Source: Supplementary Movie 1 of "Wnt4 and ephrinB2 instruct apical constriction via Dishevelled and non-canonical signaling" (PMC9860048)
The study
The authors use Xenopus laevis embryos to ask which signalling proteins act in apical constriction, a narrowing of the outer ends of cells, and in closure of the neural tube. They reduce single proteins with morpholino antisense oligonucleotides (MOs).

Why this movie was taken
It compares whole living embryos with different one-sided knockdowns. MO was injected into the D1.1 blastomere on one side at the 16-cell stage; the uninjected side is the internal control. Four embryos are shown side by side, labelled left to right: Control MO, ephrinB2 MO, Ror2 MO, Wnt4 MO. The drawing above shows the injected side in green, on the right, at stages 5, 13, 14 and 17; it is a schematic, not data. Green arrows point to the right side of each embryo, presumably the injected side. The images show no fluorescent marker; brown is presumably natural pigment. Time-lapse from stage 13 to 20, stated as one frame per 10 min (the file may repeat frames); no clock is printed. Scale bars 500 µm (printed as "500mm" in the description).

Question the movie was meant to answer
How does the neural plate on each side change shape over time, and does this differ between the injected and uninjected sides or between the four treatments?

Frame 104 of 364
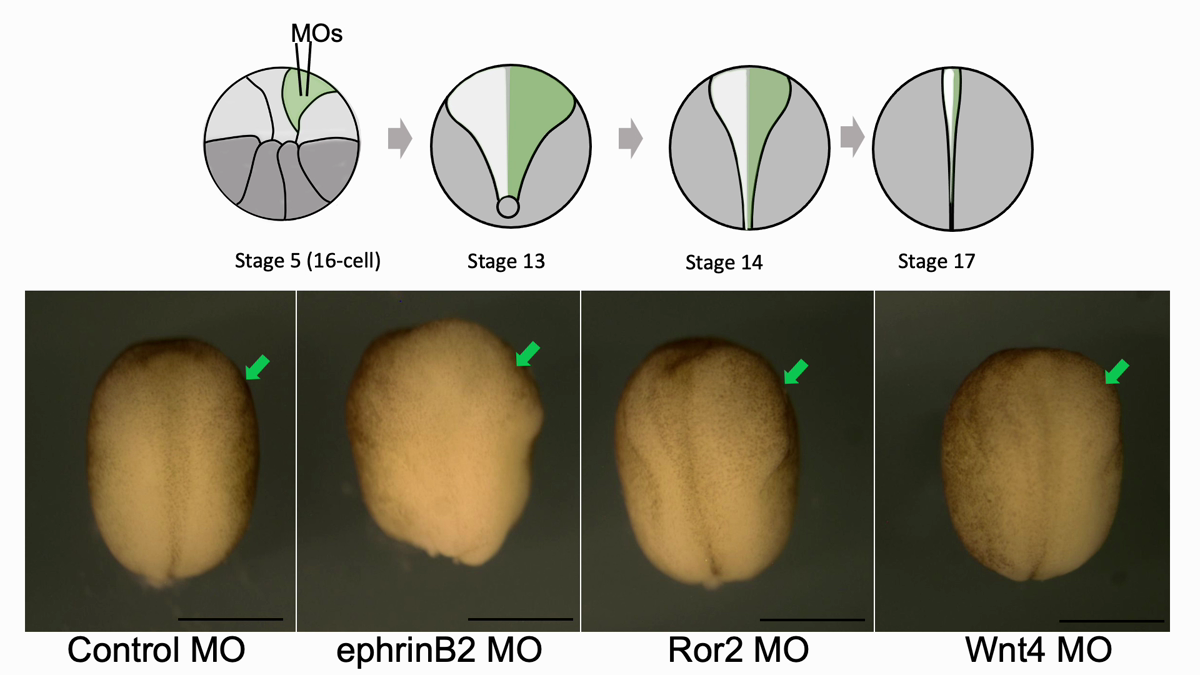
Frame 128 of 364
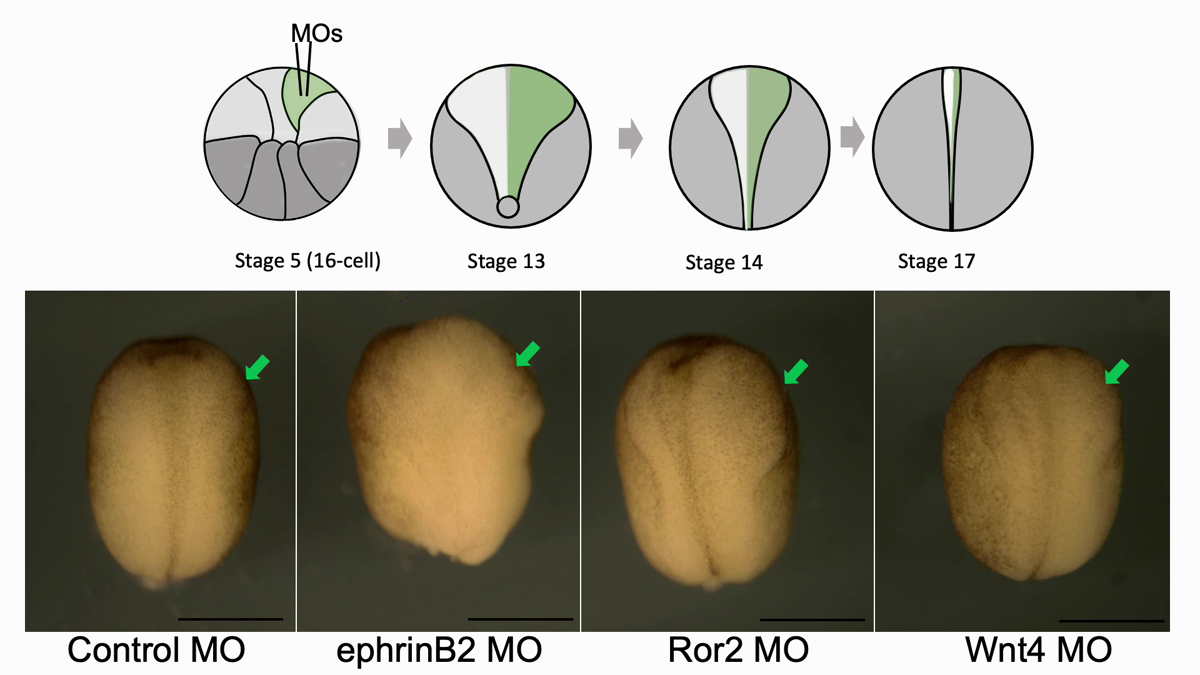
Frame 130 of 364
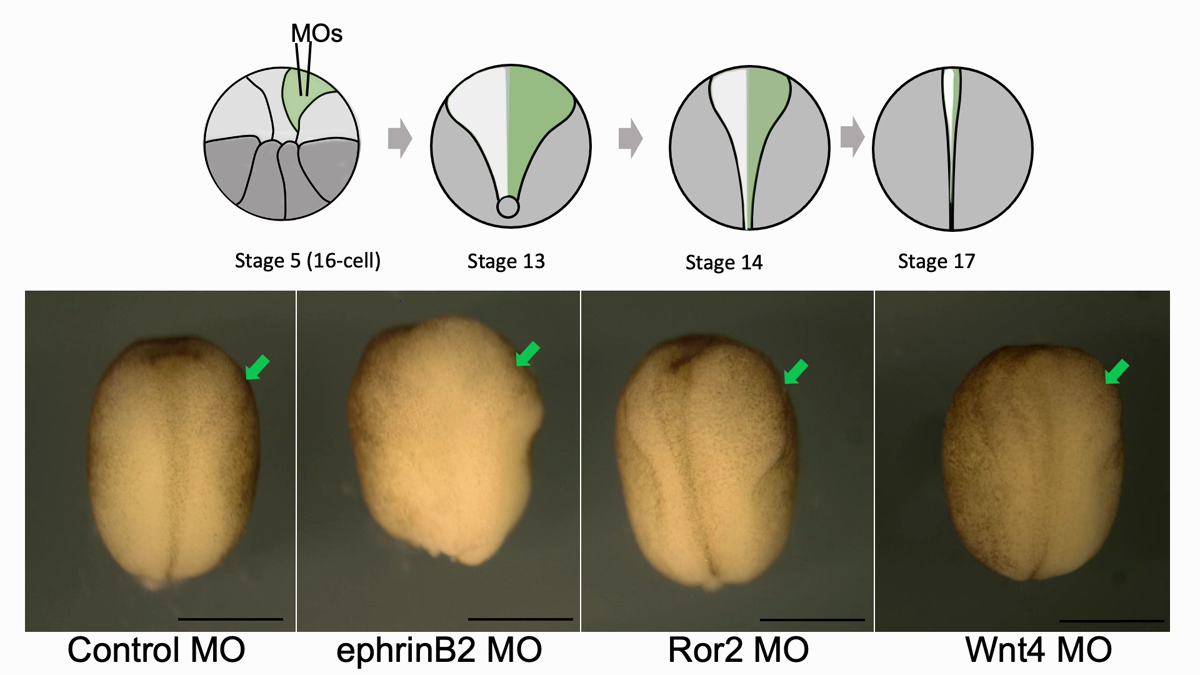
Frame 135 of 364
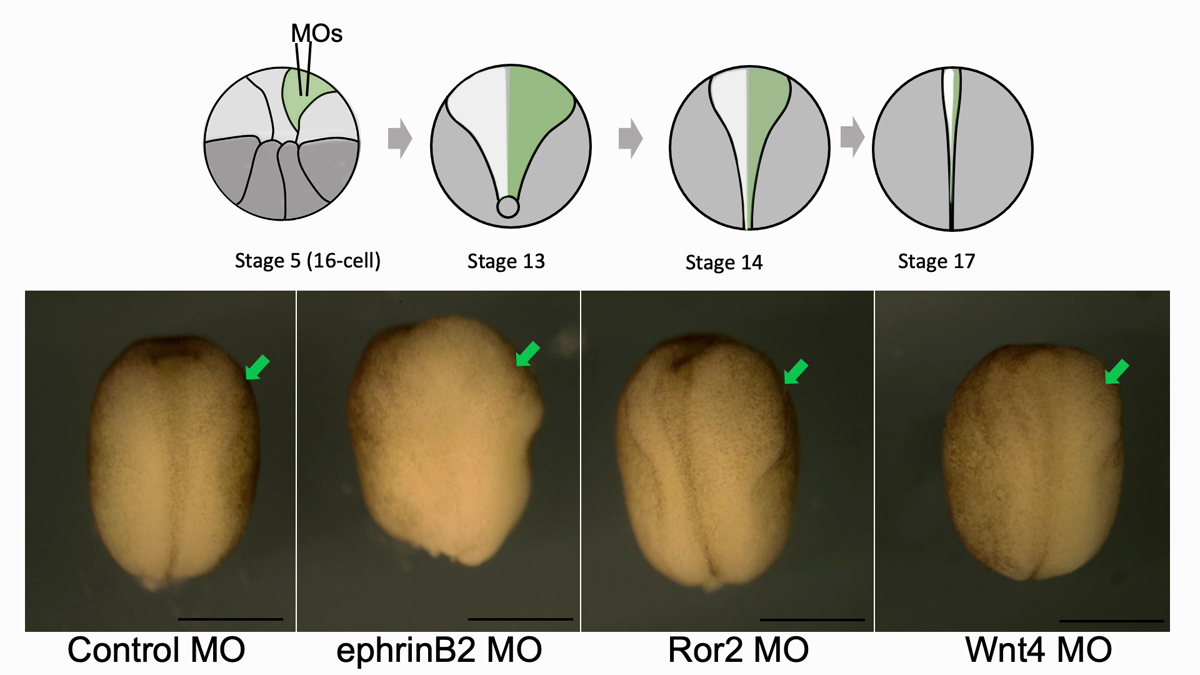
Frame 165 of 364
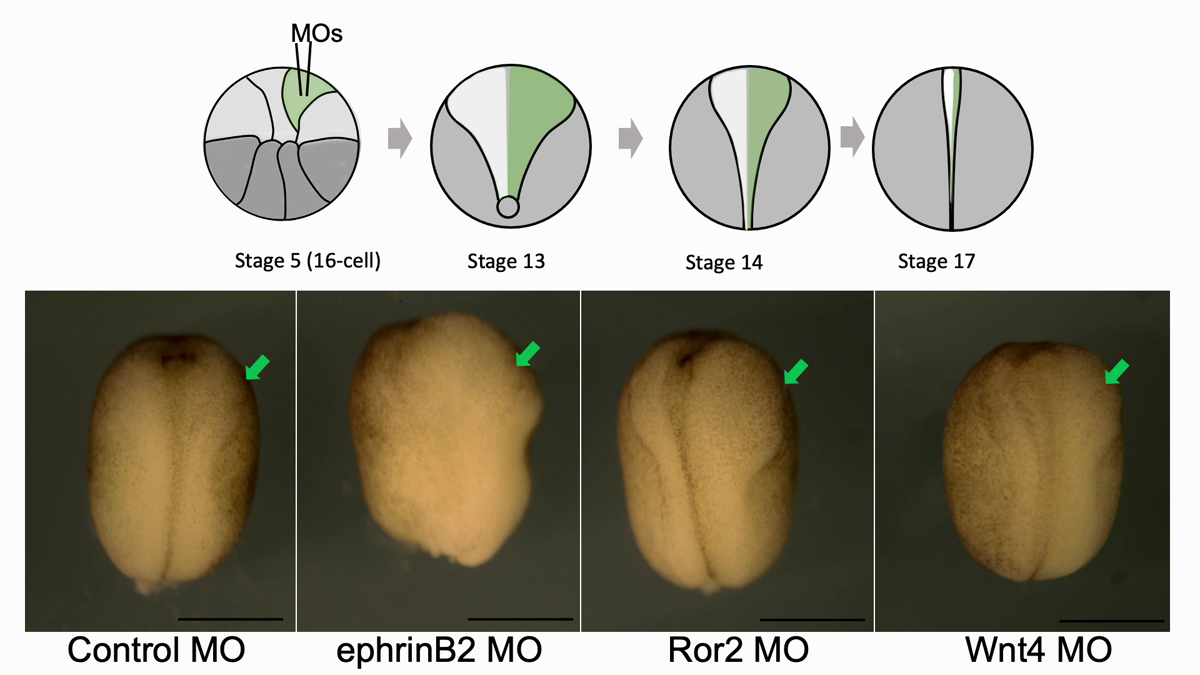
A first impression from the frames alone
Pigment condensation stops sharply at the midline, with no graded rescue of the Ror2-depleted half. Seen: a dark wedge and streak form on the uninjected half and end abruptly at the midline. The injected half keeps finely scattered pigment and stays broad for hours beside a normally folding half. Known: superficial pigment concentrates when apices shrink. Inference: the failure is largely local to depleted cells, and neither pull nor secreted signals from the normal neighbour restore it over more than a few cells. Groove shadow and tilt may sharpen the edge.

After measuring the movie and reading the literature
Ror2-depleted half stays broad beside folding half
In one frog embryo with Ror2 reduced on one side, pigment gathered and the plate folded on the normal side while the other side stayed broad, but from mid-folding the pigment line faded gradually into the depleted side and did not stop dead at the midline.

What the movie cannot show comes first. It has no tracer and no cell outlines, and there is one Ror2 MO embryo. Whether the pigment edge is the clone edge, and how apical area varies with distance from it, are untested.

What is seen: the uninjected half of this embryo folds and gathers pigment, while the injected half stays broad and speckled. In the head, at frames 106 and 130, there is a brightness step at the midline. That part of the observation stands.

The claim of a sharp stop without a grade fails for the later trunk line. From frame 146 the line recovers to flanking brightness more slowly on the injected side in 8 of 8 sampled frames; at frame 197 the distances are 26 µm on the uninjected and 59 µm on the injected side, against 29 and 34 µm in the control embryo. Head profiles agree in 7 of 8. The abrupt side is thus the uninjected one, which I infer is the wall of its raised fold.

Several measurements limit this. Before folding the asymmetry is absent or reversed, and early line position is ambiguous. The control shows tilt differences of up to about 20 µm in the trunk and reverses in the head. Its pigment also declines on that side. The injected-side band narrows between frames 146 and 254, but was as narrow at frames 28-89 as it is late, so narrowing is no evidence of rescue. The Wnt4 embryo is weakly informative and ephrinB2 has no clear line. Panels are not synchronous.

The interpretation, that failure is local to depleted cells, rests on the source paper. Fig. 2a shows flat wide injected cells; Fig. 2b shows an actin step at the tracer border; Supplementary Fig. 2g shows a phospho-myosin step across a jagged tracer edge; Fig. 5c shows Shroom3 puncta lost. Fig. 3 shows the same for Wnt4, a secreted ligand, so that the neighbour does not restore it is already visible there. Neither these figures nor the passages I read plot a response against distance, so 'not over more than a few cells' remains unmeasured.

A one-sided loss of the pigmented hinge line is published for Lulu. Mosaic shroom3 work excluded interface cells, and mosaic mouse Vangl2 shows a contrary effect.

Conclusion: an expected, published one-sided constriction defect. The extra claim about edge sharpness is not supported, and its near-reverse holds only late and in one embryo. Low interest.

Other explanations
Not mutually exclusive.
1. Strict cell autonomy with neither pull nor signal across the edge (first reader), about 35%. For: steps in actin and phospho-myosin at the tracer edge (Fig. 2b, Supplementary Fig. 2g). Against: the movie's pigment line is graded on the injected side from frame 154, and no plot of apical area against distance was found in what I read. Untested.
2. Short-range pull or partial rescue over two or three cell widths, about 7%. For: graded profile; narrowing in frames 146-254. Against: no net trend from frames 28-89; a midline pigment band is present early; control has a shallower slope; the actin and phospho-myosin images show a step.
3. Groove shadow and tilt, about 65% as a contributor to edge sharpness, under 10% as the whole effect. For: asymmetry appears only as the fold rises; the control shows up to about 20 µm of it. Against: half-plate breadth and spots differ too.
4. Reduced convergent extension, about 25% as a contributor; Ror2 acts there (established knowledge). Not separable here.
5. Morpholino toxicity, about 10%. Against: rescue by Ror2-WT mRNA and open plates in 15 of 15 crispants.

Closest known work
Nearest: PMC9860048 (source, opened): same movie and the same local failure, with tracer, actin and phospho-myosin. Left over: only the pigment profile at the edge in one embryo.
PMC3839891 (Lulu, opened in passages): one-sided Lulu MO weakens or abolishes the pigmented hinge line and flattens the fold on the injected side only. Same readout, different protein, no distance profile.
PMC9010020 (shroom3 mosaic crispants, opened in passages): control and crispant cells in one Xenopus plate; interface cells excluded, so edge effects not measured.
PMC7895924 (mosaic Vangl2 mouse, opened in passages): contrary case, deleted cells stop about five normal neighbours from constricting.
PMC9340557 (opened in passages): one-sided surface-ectoderm Itgb1 MO impairs adjacent plate, a non-autonomous effect in Xenopus.
PMC12448316, PMC10733383, PMC3127988: seen in search only.

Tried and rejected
Baseline test before folding: went against a standing asymmetry and made early line position ambiguous, so the claim is now limited to frames 154-254 in the trunk. Narrowing as a sign of rescue: dropped as a trend. Edge width at 50% and 90%: mostly same direction, plateau-dependent. Spot counting: noisy, and blind where the line suppresses minima. Wnt4 and ephrinB2 embryos as repeats: tilt, or no clear line. Two scripts failed.

